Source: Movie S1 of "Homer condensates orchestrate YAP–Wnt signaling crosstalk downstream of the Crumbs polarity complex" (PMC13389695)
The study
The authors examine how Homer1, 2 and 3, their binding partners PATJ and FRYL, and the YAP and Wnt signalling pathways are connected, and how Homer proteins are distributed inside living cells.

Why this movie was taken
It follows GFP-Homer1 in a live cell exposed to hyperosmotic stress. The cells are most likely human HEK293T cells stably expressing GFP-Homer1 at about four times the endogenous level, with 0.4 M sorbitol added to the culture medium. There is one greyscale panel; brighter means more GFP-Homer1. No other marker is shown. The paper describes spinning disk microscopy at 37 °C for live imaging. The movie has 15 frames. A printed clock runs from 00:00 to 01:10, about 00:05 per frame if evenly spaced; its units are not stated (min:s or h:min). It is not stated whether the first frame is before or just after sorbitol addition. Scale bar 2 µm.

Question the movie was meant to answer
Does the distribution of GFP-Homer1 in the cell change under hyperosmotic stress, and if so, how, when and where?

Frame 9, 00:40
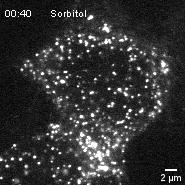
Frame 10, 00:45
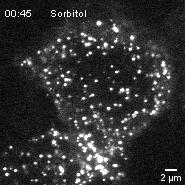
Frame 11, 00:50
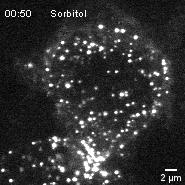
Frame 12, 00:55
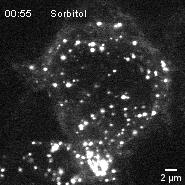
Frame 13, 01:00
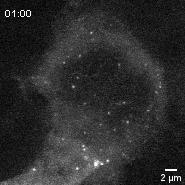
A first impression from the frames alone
Small Homer1 puncta disappear and smooth haze becomes visible at the cell edge while sorbitol is still marked. Seen: from 00:45 to 00:55 the number of puncta outside the dense cluster falls strongly. The survivors do not grow obviously enough to account for all the losses. A smooth band of GFP-Homer1 with few puncta becomes clearer beyond the outermost puncta, and the cell outline is rounder and wider. Inference: the cell may be regaining volume under sustained stress, so that dispersed Homer1 falls back toward its assembly threshold and the smallest assemblies dissolve first while large ones survive. The late 'coarsening' would then be partly selective dissolution rather than fusion, and the assemblies would be tracking cell volume before any washout. A change of focal plane is the main alternative.

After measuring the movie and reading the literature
Homer1 droplets get fewer during sustained osmotic stress
In one cell, the number of visible Homer1 droplets halves during the last 15 minutes of sorbitol and the visible droplet signal falls by about 40%, more than simulated merging gives, but the diffuse signal does not rise and the cell does not visibly widen, so whether droplets dissolve or leave the imaged plane is untested.

The deciding tests, cell volume and whole-cell Homer1 during the sorbitol hold, cannot be run on this movie. Two visible signs that the proposal expects came out against it: the haze does not rise and the cell does not widen.

Sorbitol makes GFP-Homer1 condense. The first reader saw small droplets vanish late in the sorbitol period and a smooth rim appear, and suggested volume recovery with selective dissolution.

The loss is real. The main cell outside the cluster holds 193, 180, 157, 123, 99 and 80 puncta in frames 7 to 12, and one neighbour falls from 42 to 18. It begins before the quoted window. Survivors do grow (median 0.22 to 0.28 um2), yet visible punctum signal falls 40%, also in clipping-tolerant fits.

The rim is real only as an absence. Puncta within 1 um of the edge fall from 14/149 to 2/65, but haze there and in the cytoplasm is constant until washout, and the measured profile is 9912 then 9647 px. A fixed saturation level could hide dissolution and swelling could be vertical, so the idea is not refuted.

Fusion alone is not enough. Simulated conserved-volume fusion keeps 89-95% of punctum signal; the movie keeps 61%. Values read from the paper's Fig. 4G also leave a 29-38% shortfall. I had thought resolution could explain this; the simulation says otherwise, within its assumed optics. The missing material has either dissolved or left the plane. Field signal doubles on sorbitol, then falls 23% while sorbitol is marked, and does not end below its starting level: this fits re-dilution or drift better than bleaching. Spot widths argue against gross defocus.

Preferential loss of small droplets is weak: 21/127 against 7/126 by linking, but shifted controls link 70-84%, and by brightness both classes halve. Local fusion is also weak: survivors beside losses gained more only in frames 6-7 and 11-12.

Movie 4's PATJ-negative region also loses dim puncta, 17 to 1, without rising haze; Movie 2 is no test.

The paper reports the central event: number falls and size rises, 'consistent with coarsening', about 122 to 64 particles in ten cells. Supplement figures S8-S11 add no late time course of these cells. ASK3 condensates decline similarly, in the time range of volume recovery.

I commit to coarsening plus loss from the imaged plane (55%), over partial dissolution (27%) and focus or bleaching alone (18%). What is new is small: a signal shortfall in one main cell, cause untested.

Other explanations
(1) Partial dissolution on volume recovery, about 27%. For: 40% loss of visible punctum signal beyond simulated fusion; field signal more than doubles on sorbitol and then declines 23% from frame 8 to 12 while sorbitol is marked, as re-dilution would give; possible excess loss of small puncta (p=0.008, unreliable links); ASK3 precedent. Against: haze does not rise, outline does not widen; neighbour haze falls 36 to 27 over frames 7-12; both brightness classes halve; Homer1 is largely immobile by FRAP, although washout clears puncta within one 5-min frame. Constant haze is also expected at a fixed saturation level, and height change is invisible here, so it is not refuted.
(2) Focus/height shift or bleaching alone, about 18%. For: signal falls in main region (534k to 429k), lower-left (90k to 54k) and cluster (362k to 315k) over frames 8-12 with no diffuse gain; puncta over nucleus 24 to 10. Against: sharp spots; the Fig. 4G fall in 10 cells; field signal after washout is not below the pre-sorbitol level (424k versus 368k), which speaks against heavy bleaching, though cells moved.
(3) Early washout: <3%; label persists to frame 12 and frame 13 changes abruptly.

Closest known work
Nearest outside paper: PMC7921423 (ASK3; opened, passages). Same: condensates rise with hyperosmolality, then number 'gradually decreased several dozen minutes after hyperosmotic stress', said to match the time range of cell volume recovery; fusion and reversibility shown. Differs: other protein and cell line, mannitol/NaCl; its Supplementary Fig. 1 not seen. 
PMC13389695 (source; opened): same count fall, explained as coarsening. 
PMC10363123 (opened, passages): crowding readouts partly recover in N2a cells, though volume was said not to recover during observation. 
PMC7948973 (review; opened, passages): rapid reversible hyperosmotic condensates. 
PMC13242282 (opened, passages): YAP condensates at 10 min and 2 h; no matching decline found there. 
PMC12262303, PMC10024530: search results only. 
Left as new: only the signal shortfall, flat haze and puncta-poor rim, in one main cell.

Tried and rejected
Swelling by outline: no trend. Rising haze: flat, and falling in the neighbour. Radial haze profiles: early frames contaminated by unresolved puncta. Linking: shifted-control link rate 70-84%. Dimming/defocus controls: defocus could mimic the count loss, dimming could not. My earlier idea that resolution-limited areas explain the shortfall: contradicted by simulation, ratio 1.08-1.20 (assumed PSF and random positions). Heavy bleaching: not supported by post-washout field signal. Movie 2 counts: no usable trend.

